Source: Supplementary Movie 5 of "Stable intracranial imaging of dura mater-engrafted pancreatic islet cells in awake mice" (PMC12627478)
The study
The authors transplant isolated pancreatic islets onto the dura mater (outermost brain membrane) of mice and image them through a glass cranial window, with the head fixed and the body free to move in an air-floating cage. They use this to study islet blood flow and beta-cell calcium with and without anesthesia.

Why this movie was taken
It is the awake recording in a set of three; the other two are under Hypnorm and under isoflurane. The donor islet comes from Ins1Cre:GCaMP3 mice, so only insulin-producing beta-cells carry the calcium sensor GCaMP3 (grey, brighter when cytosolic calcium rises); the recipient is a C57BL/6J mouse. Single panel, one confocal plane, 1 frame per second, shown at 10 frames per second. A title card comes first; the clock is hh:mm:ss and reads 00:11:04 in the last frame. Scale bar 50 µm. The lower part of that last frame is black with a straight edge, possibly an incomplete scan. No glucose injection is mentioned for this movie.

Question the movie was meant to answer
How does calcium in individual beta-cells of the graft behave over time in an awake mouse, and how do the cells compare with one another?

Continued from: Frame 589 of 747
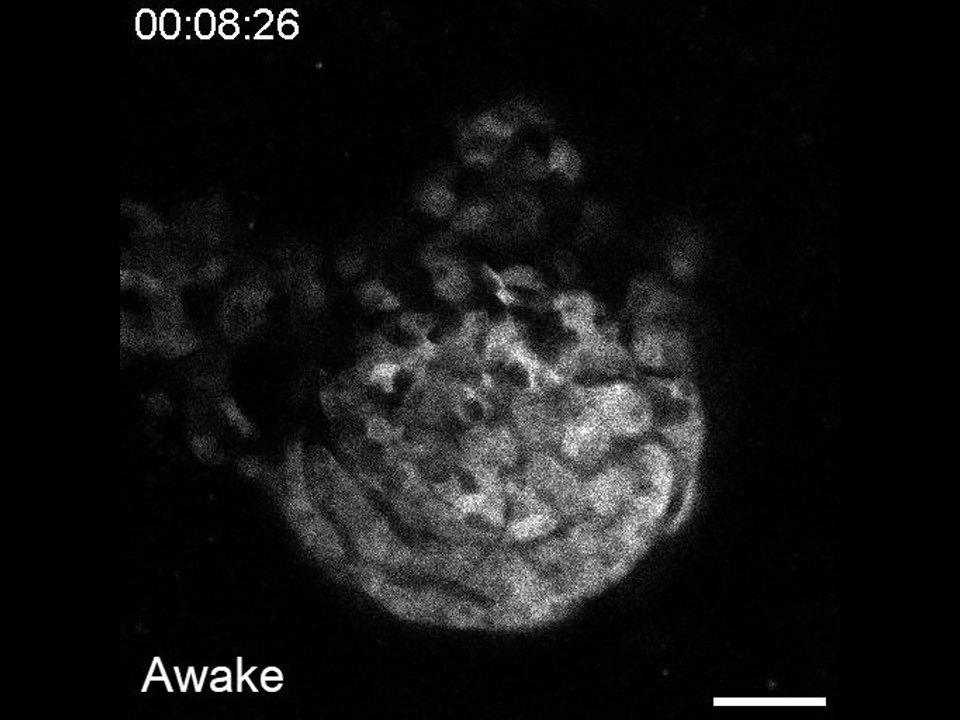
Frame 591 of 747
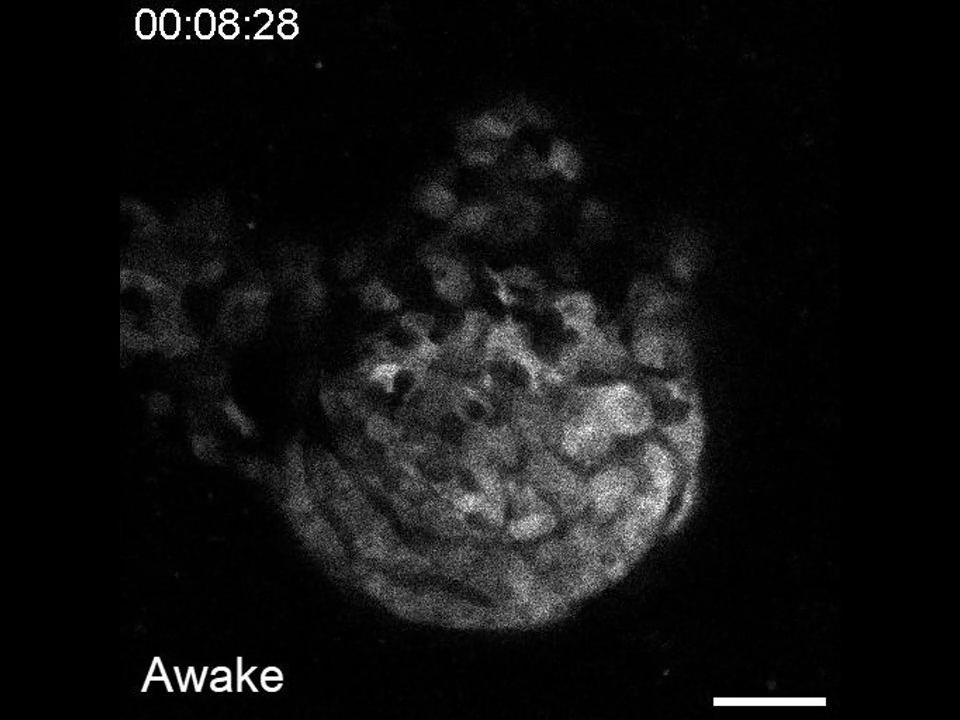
The main islet is now repolarising in earnest, ending its fourth high-calcium phase. Between 506 and 508 s GCaMP3 signal drops by about a fifth, most across the core and the cords nearer the side cluster, while capillary outlines hold and the small lobe and side cluster, already low, barely change. A loss of light or a large focal shift would not spare them so selectively. Potassium channels are probably reopening across the coupled network, so calcium entry stops and pumps and ER uptake begin to clear the cytosol.

The far flank again holds out: one compact group of beta-cells beside a capillary loses little and now stands out from its dimming surroundings. Its cells probably share strong coupling or a metabolic state that keeps KATP channels closed longer. This shutdown comes about 144 s after the last, against 156 and 170 s for the intervals before, so the cycle is still shortening.

The thin junctional cell also dims, although a slight local outline change makes that less certain.

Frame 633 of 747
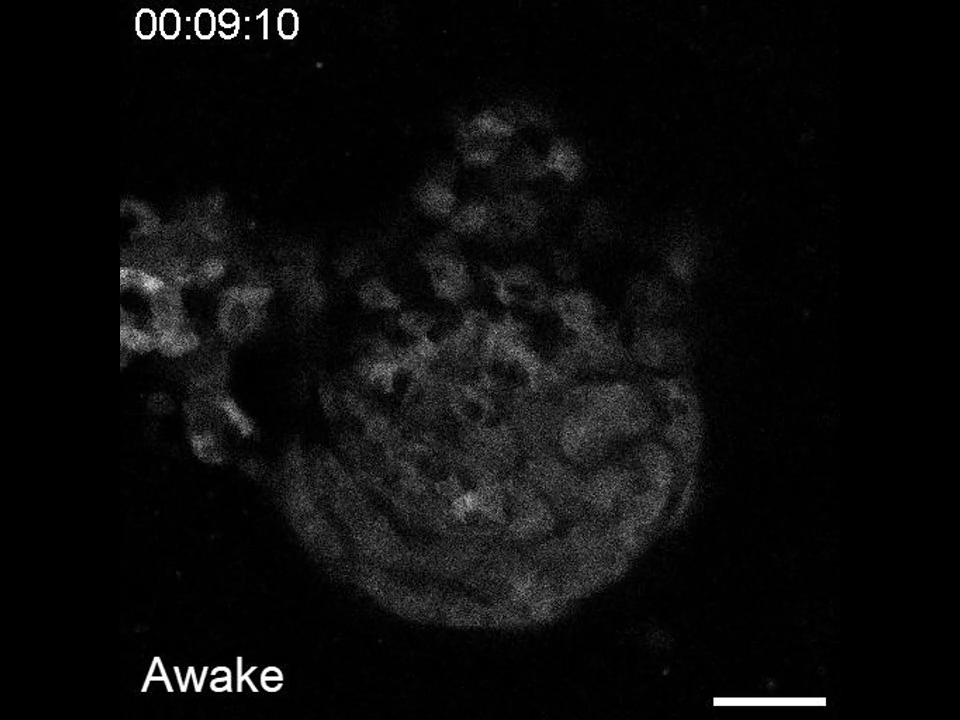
The main islet completes its shutdown and enters a fourth quiet phase. GCaMP3 loses most of its height by about 512 s, then drifts down slowly until about 536 s and stays low to 550 s. The far-flank group that held out is halfway down at about 510 s, some 4 s after the flank facing the side cluster, and drops steeply to a similar low level by about 514 s, so it was late rather than independent. The decline has two parts. The fast one, over several seconds, probably marks repolarisation and the end of calcium entry. The slow tail of some 20 s far outlasts GCaMP3's own response; ER stores leaking calcium back while pumps work would be one explanation, but the movie does not report it. The bright core cell again stays above its silent neighbours, supporting a higher sensor level.

The side cluster starts the next cycle while the islet is quiet: its beta-cells begin brightening by about 536 s and are clearly active at 550 s, including the elongated cell toward the islet. That is about 144 s after its last rise, so the lead and interval persist. The small lobe remains low. With the islet's edge cells still dim, activity has not spread across the gap.

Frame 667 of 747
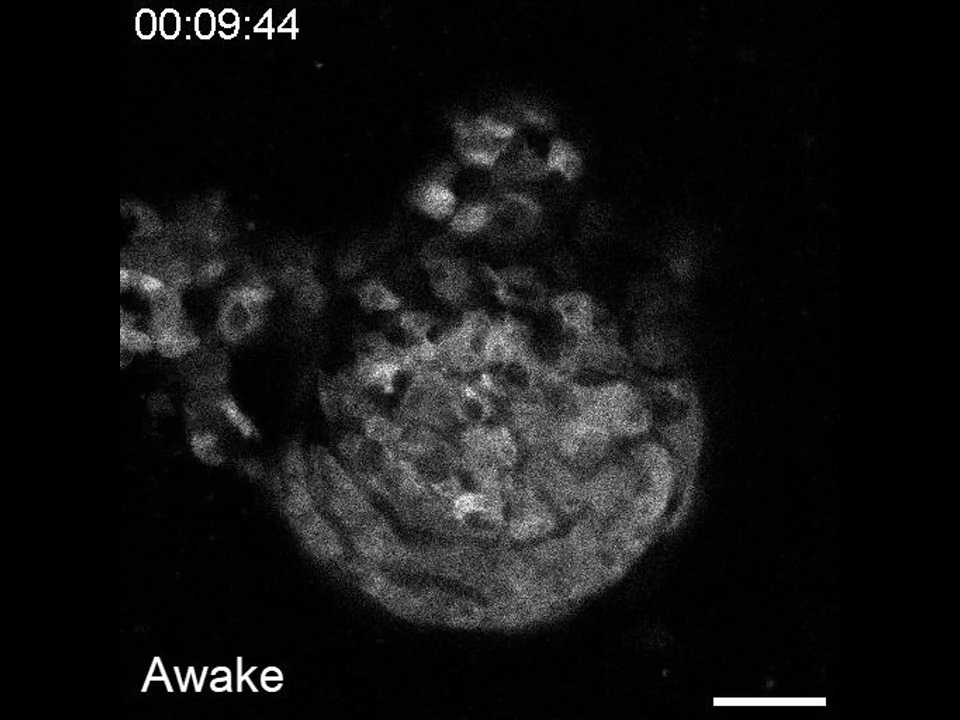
The main islet ends its fourth quiet phase and fires a fifth shared calcium rise. GCaMP3 stays low across its cords to 566 s, steps up everywhere by 568 s and is about halfway up at 584 s. This is roughly 146 s after the previous rise, so the shorter rhythm persists. Its beta-cells are probably depolarising together as rising ATP/ADP closes KATP channels. Capillary lines in the core sharpen slightly before the rise, hinting at a small focal shift, but that would not brighten the whole islet progressively.

All regions start within about 2-4 s, so no wave front can be followed at this frame rate. Relative to their own range, the flank facing the side cluster and the far flank rise together, while parts of the core are slightly ahead and the outermost curved cords trail by about 4 s. The far flank is therefore late to switch off in earlier cycles without being early to switch on. The side cluster, active throughout the islet's silence, is past its peak and dimming by 584 s. The small lobe starts with the islet at about 567 s, so its lead is small and variable.

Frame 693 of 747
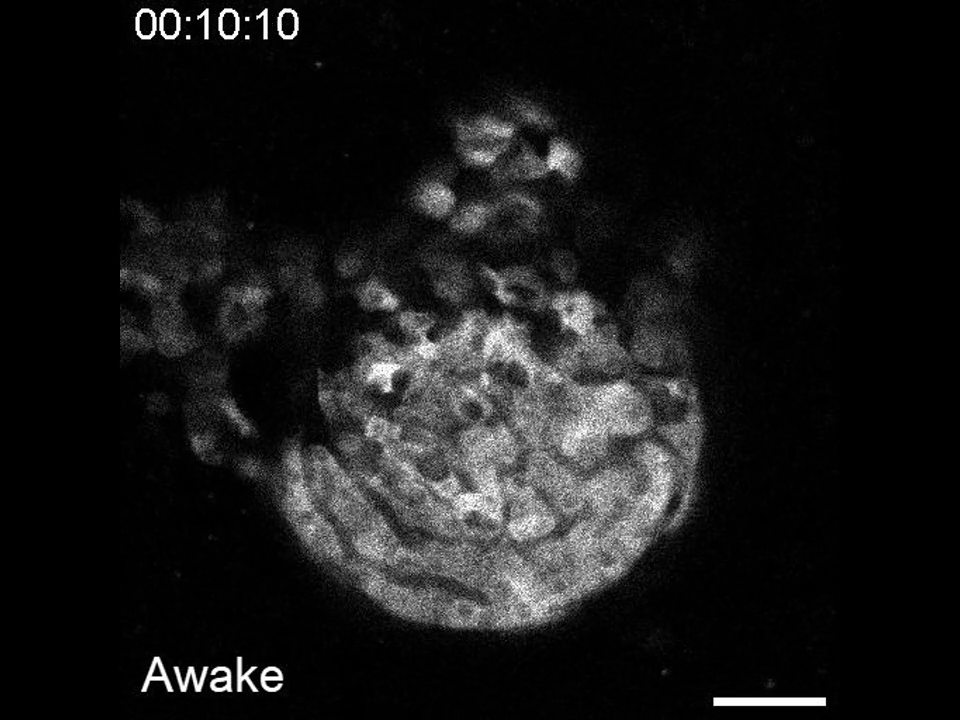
The main islet builds into its fifth high-calcium plateau as the side cluster switches off. GCaMP3 signal in the islet climbs from about halfway at 584 s through about 602-606 s, then levels off; the flank facing the side cluster and the far flank fill in together, and the outermost curved cords slightly after them. From onset to plateau the ramp lasts roughly 35-40 s, too slow to be sensor lag. Calcium influx probably outpaces pumping gradually as cells fire more intensely, since nearly all of them had already begun.

The side cluster fades steadily, is about halfway down at 597 s and continues to dim, with its ring-shaped cell holding out longest. That is about 140 s after its previous half-fall, so it keeps pace with the islet. In the small lobe, the filled cells nearest the side cluster weaken while a cell on the opposite side brightens. Such opposite changes among neighbours fit weak local coupling better than a shared blood-glucose signal alone.

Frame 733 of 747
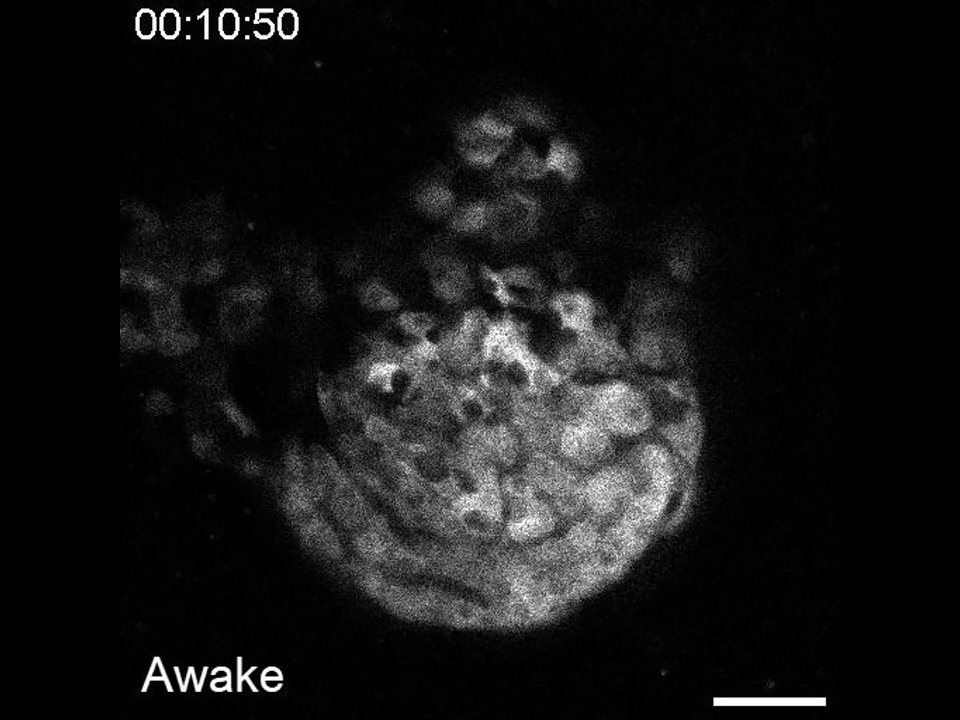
The main islet holds its fifth high-calcium phase and then begins to leave it. GCaMP3 signal stays high across its cords from 610 to about 646 s, then drops by 650 s, first in the cords nearest the side cluster and next in the core, while the far flank stays bright. Potassium channels are probably reopening there first, as in earlier cycles, so regional differences in when the active phase ends look like a lasting property of the graft. Some outlines in the far flank and core also change at 650 s, so a small focal shift may exaggerate the drop. The fall begins about 144 s after the last one did, so the recent rhythm holds.

Junctional beta-cells facing the small lobe instead remain bright through most of this decline; the thin one peaks near 636 s, late in the islet's plateau as in earlier cycles. The side cluster completes its decline by about 620 s and then stays quiet. The small lobe steps down from about 630 s, before the islet, but not as a unit: one filled cell fades steadily, while its neighbour dips and brightens again around 644 s. The lobe is therefore still partly active as the islet turns off.

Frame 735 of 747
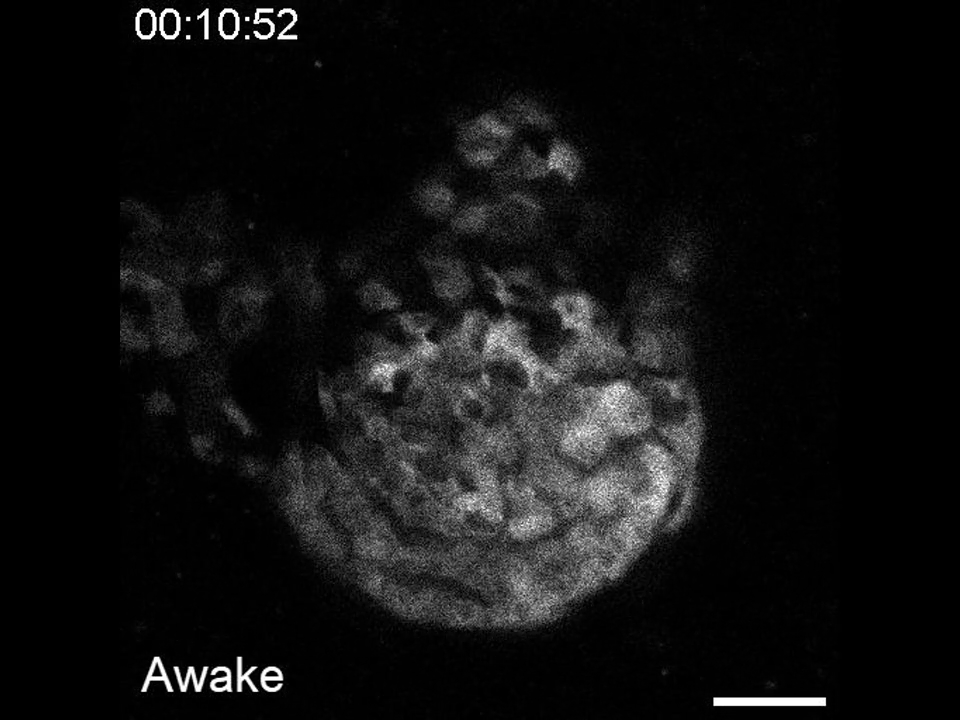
The main islet is now repolarising broadly, ending its fifth high-calcium phase. Within two seconds GCaMP3 signal drops by about a fifth, mostly across the core and the cords nearer the side cluster, while the side cluster and the faint cells outside the far flank barely change, so a general loss of light is unlikely. Potassium channels are probably reopening through the coupled network, letting extrusion overtake calcium entry. Some core outlines shift slightly, so a small focal change may add to the drop.

The far flank again lags: its compact group beside the capillary and the adjoining rim dim less and now stand out, much as at 508 s. The same cells holding out in successive cycles points to a stable local property, such as metabolism or coupling, rather than chance.

The junctional cells that stayed bright until now dim too, including the thin one, so they outlast their neighbours but do not escape the shutdown. What is left of the small lobe's activity falls at the same time, including the filled cell that had brightened again, so its final shutdown joins the islet's.

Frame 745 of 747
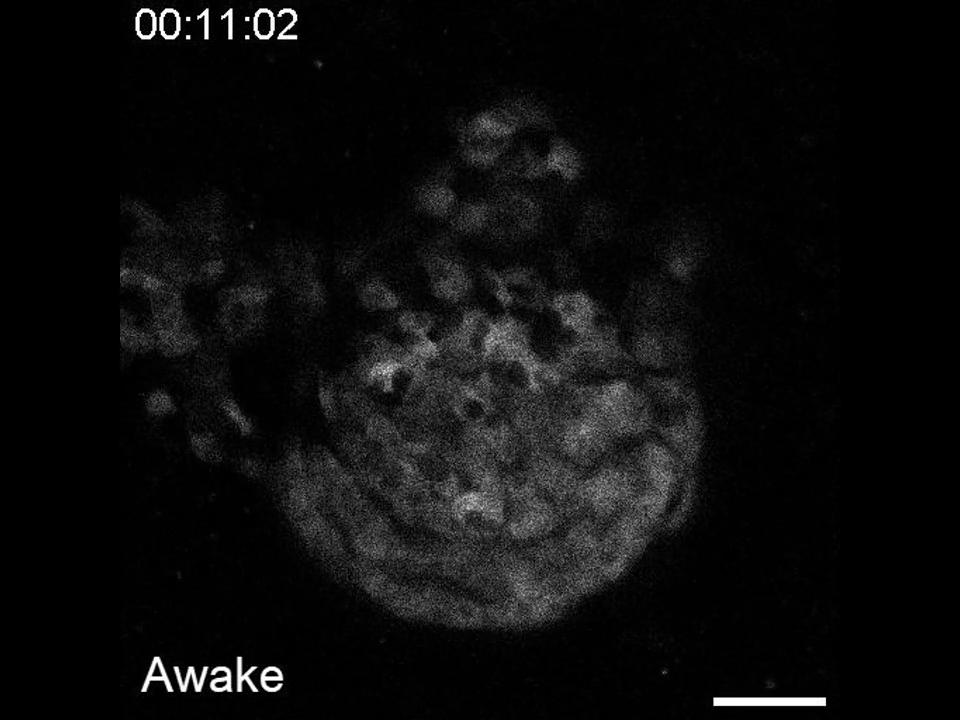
The main islet is completing its fifth shutdown and heading into another quiet phase. GCaMP3 signal keeps sinking between 652 and 662 s, now mostly in the far flank: the compact group beside the capillary and the adjoining rim lose most of their advantage by about 658 s, while the core, already low, falls less. Those beta-cells are again late rather than independent, probably because repolarisation reaches them last or their KATP channels reopen later. As in the last cycle, a steep drop gives way to a slow decline. The graft shifts slightly around 658 s, but the dimming persists after outlines return.

The bright core cell again stands above its quieting neighbours, as expected if it holds more sensor, and some junctional cells also remain brighter. The small lobe is now falling to its quiet level with the islet.

Beside the side cluster, one small round cell brightens from about 656 s while the islet dims. Judging by the last interval, the cluster's own rise would come some 15-20 s later. This cell is an unreliable herald: of its earlier active spells, one began before the cluster fired and one as the cluster was shutting off.

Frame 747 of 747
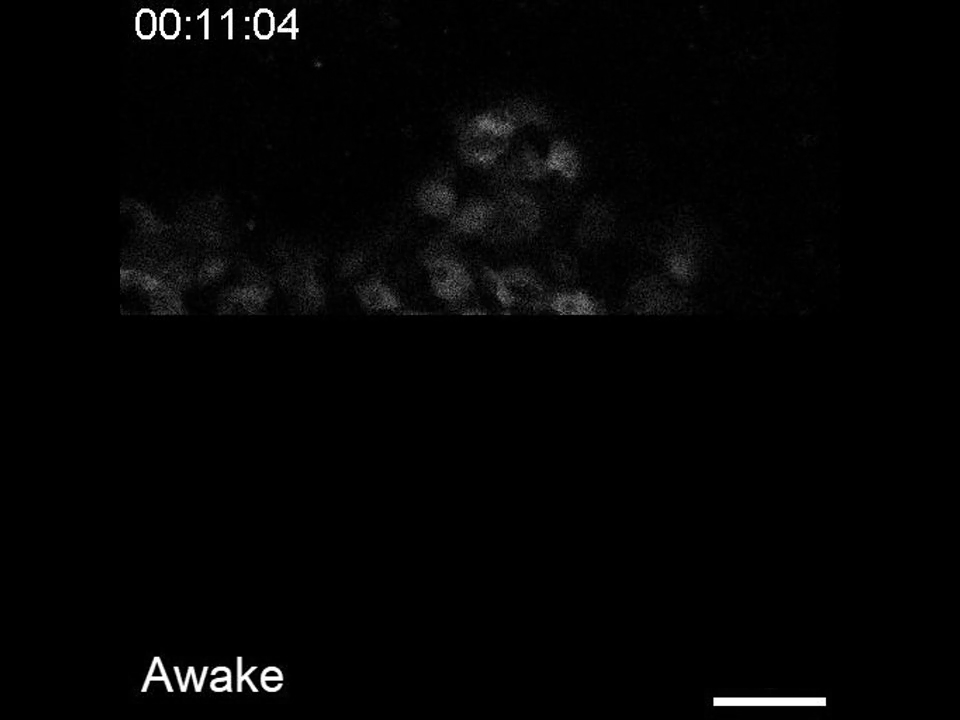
The part of the graft still visible shows no clear calcium change in these last two seconds. The black region is an unfinished scan, not silent beta-cells: it removes nearly all of the main islet along a straight edge. Small-lobe cells keep a modest GCaMP3 signal, and the visible part of the side cluster stays dim. Some junctional cells look rounder, probably from a slight focal shift. The small round cell beside the side cluster is lost, so its new active spell cannot be followed.

Over the whole recording, the awake graft's beta-cells oscillate slowly, with shutdowns about 170, 156, 144 and 144 s apart. The main islet acts as a coupled network that switches on almost everywhere at once and switches off as a quick sweep ending on its far flank. The side cluster starts 31-36 s before it, and the small lobe starts with it or slightly earlier and is mostly off before it. Gap-junction coupling within groups, with weak coupling or shared input between them, would explain this, but neither coupling nor blood glucose was measured here.

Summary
The graft's beta-cells form a slow, coupled calcium oscillator. Probably, metabolism rhythmically closes KATP channels, cells depolarise and admit calcium, gap junctions align neighbours, and potassium-channel reopening and pumps end each phase. GCaMP3 reports only the calcium; membrane potential, coupling, glucose and insulin were not measured.

The main islet was already in a high-calcium phase, halfway down at about 38 s. Four further phases followed, at half-height about 0:02:11-0:03:28, 0:04:52-0:06:04, 0:07:18-0:08:28 and 0:09:45-0:10:52. Shutdowns came 170, 156, 144 and 144 s apart. Each rise began within about 2 s across the islet and climbed over 35-40 s; each fall was steep for several seconds, then had a slow tail.

The side cluster began 31-36 s before the main islet and usually ended its main burst about 50 s before it, with weak extra bursts late in the second and third islet phases. The small lobe began with the islet or up to 15 s earlier and was mostly off 11-30 s before it. At shutdown, the flank facing the side cluster dimmed 1-7 s before the far flank. Dark channels between cords are probably capillaries, but flow was not visible. In the last frame, most of the main islet is missing because the scan is incomplete.

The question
Partly answered. Most main-islet beta-cells share slow, recurrent calcium oscillations (high at frames 287, 529 and 693; falling at 291, 591 and 735), so they are neither silent nor firing independently. They are not identical: the far flank stays bright longest (frames 591, 735), and satellite groups keep different phases (frames 529, 633, 693). One small cell beside the side cluster was active for only two full spells, at about 57-104 and 309-366 s, outside the common rhythm.

Individual cells are resolved best in the looser region and the small lobe, where neighbours can differ in timing. Within packed cords, cell borders are unclear, so timing was compared by region rather than by cell. One plane, small focal shifts and one graft limit further ranking, and this movie alone cannot show what anesthesia changes.

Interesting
First, the side cluster consistently activates before the main islet across a gap, and the groups seem to feel each other: nearly the whole quiet islet flickered up 7-9% for one sampled frame as the side cluster (86 s) or the small lobe (268 s) started. This could mean weak coupling or shared neural input with different thresholds; leading does not prove pacing. I am confident of the order, not the cause. Silencing the cluster optogenetically, or imaging the gap in three dimensions, would test it.

Second, shutdown ends on the far flank in all five cycles, though the delay was only about 1 s in the second, whereas that flank does not switch on early. In isolated islets, more than half show substantial changes in the wave axis over time (PMC11820133), so this stable off-order is notable; metabolism, KATP activity, coupling or perfusion could set it. Mapping NAD(P)H and blood flow, then recording connexin 36-deficient grafts, would help.

Third, the cycle shortens from about 170 to 144 s and then holds. Changing glucose or autonomic tone in the awake mouse could retune the metabolic rhythm, but spontaneous drift is equally possible: in the paper's awake recording without glucose injection, another graft oscillates for an hour with variable intervals of roughly 100-150 s. I am fairly sure of the shortening, from only a few cycles. Longer recordings with continuous glucose sensing, a glucose clamp and autonomic blockers would separate these.

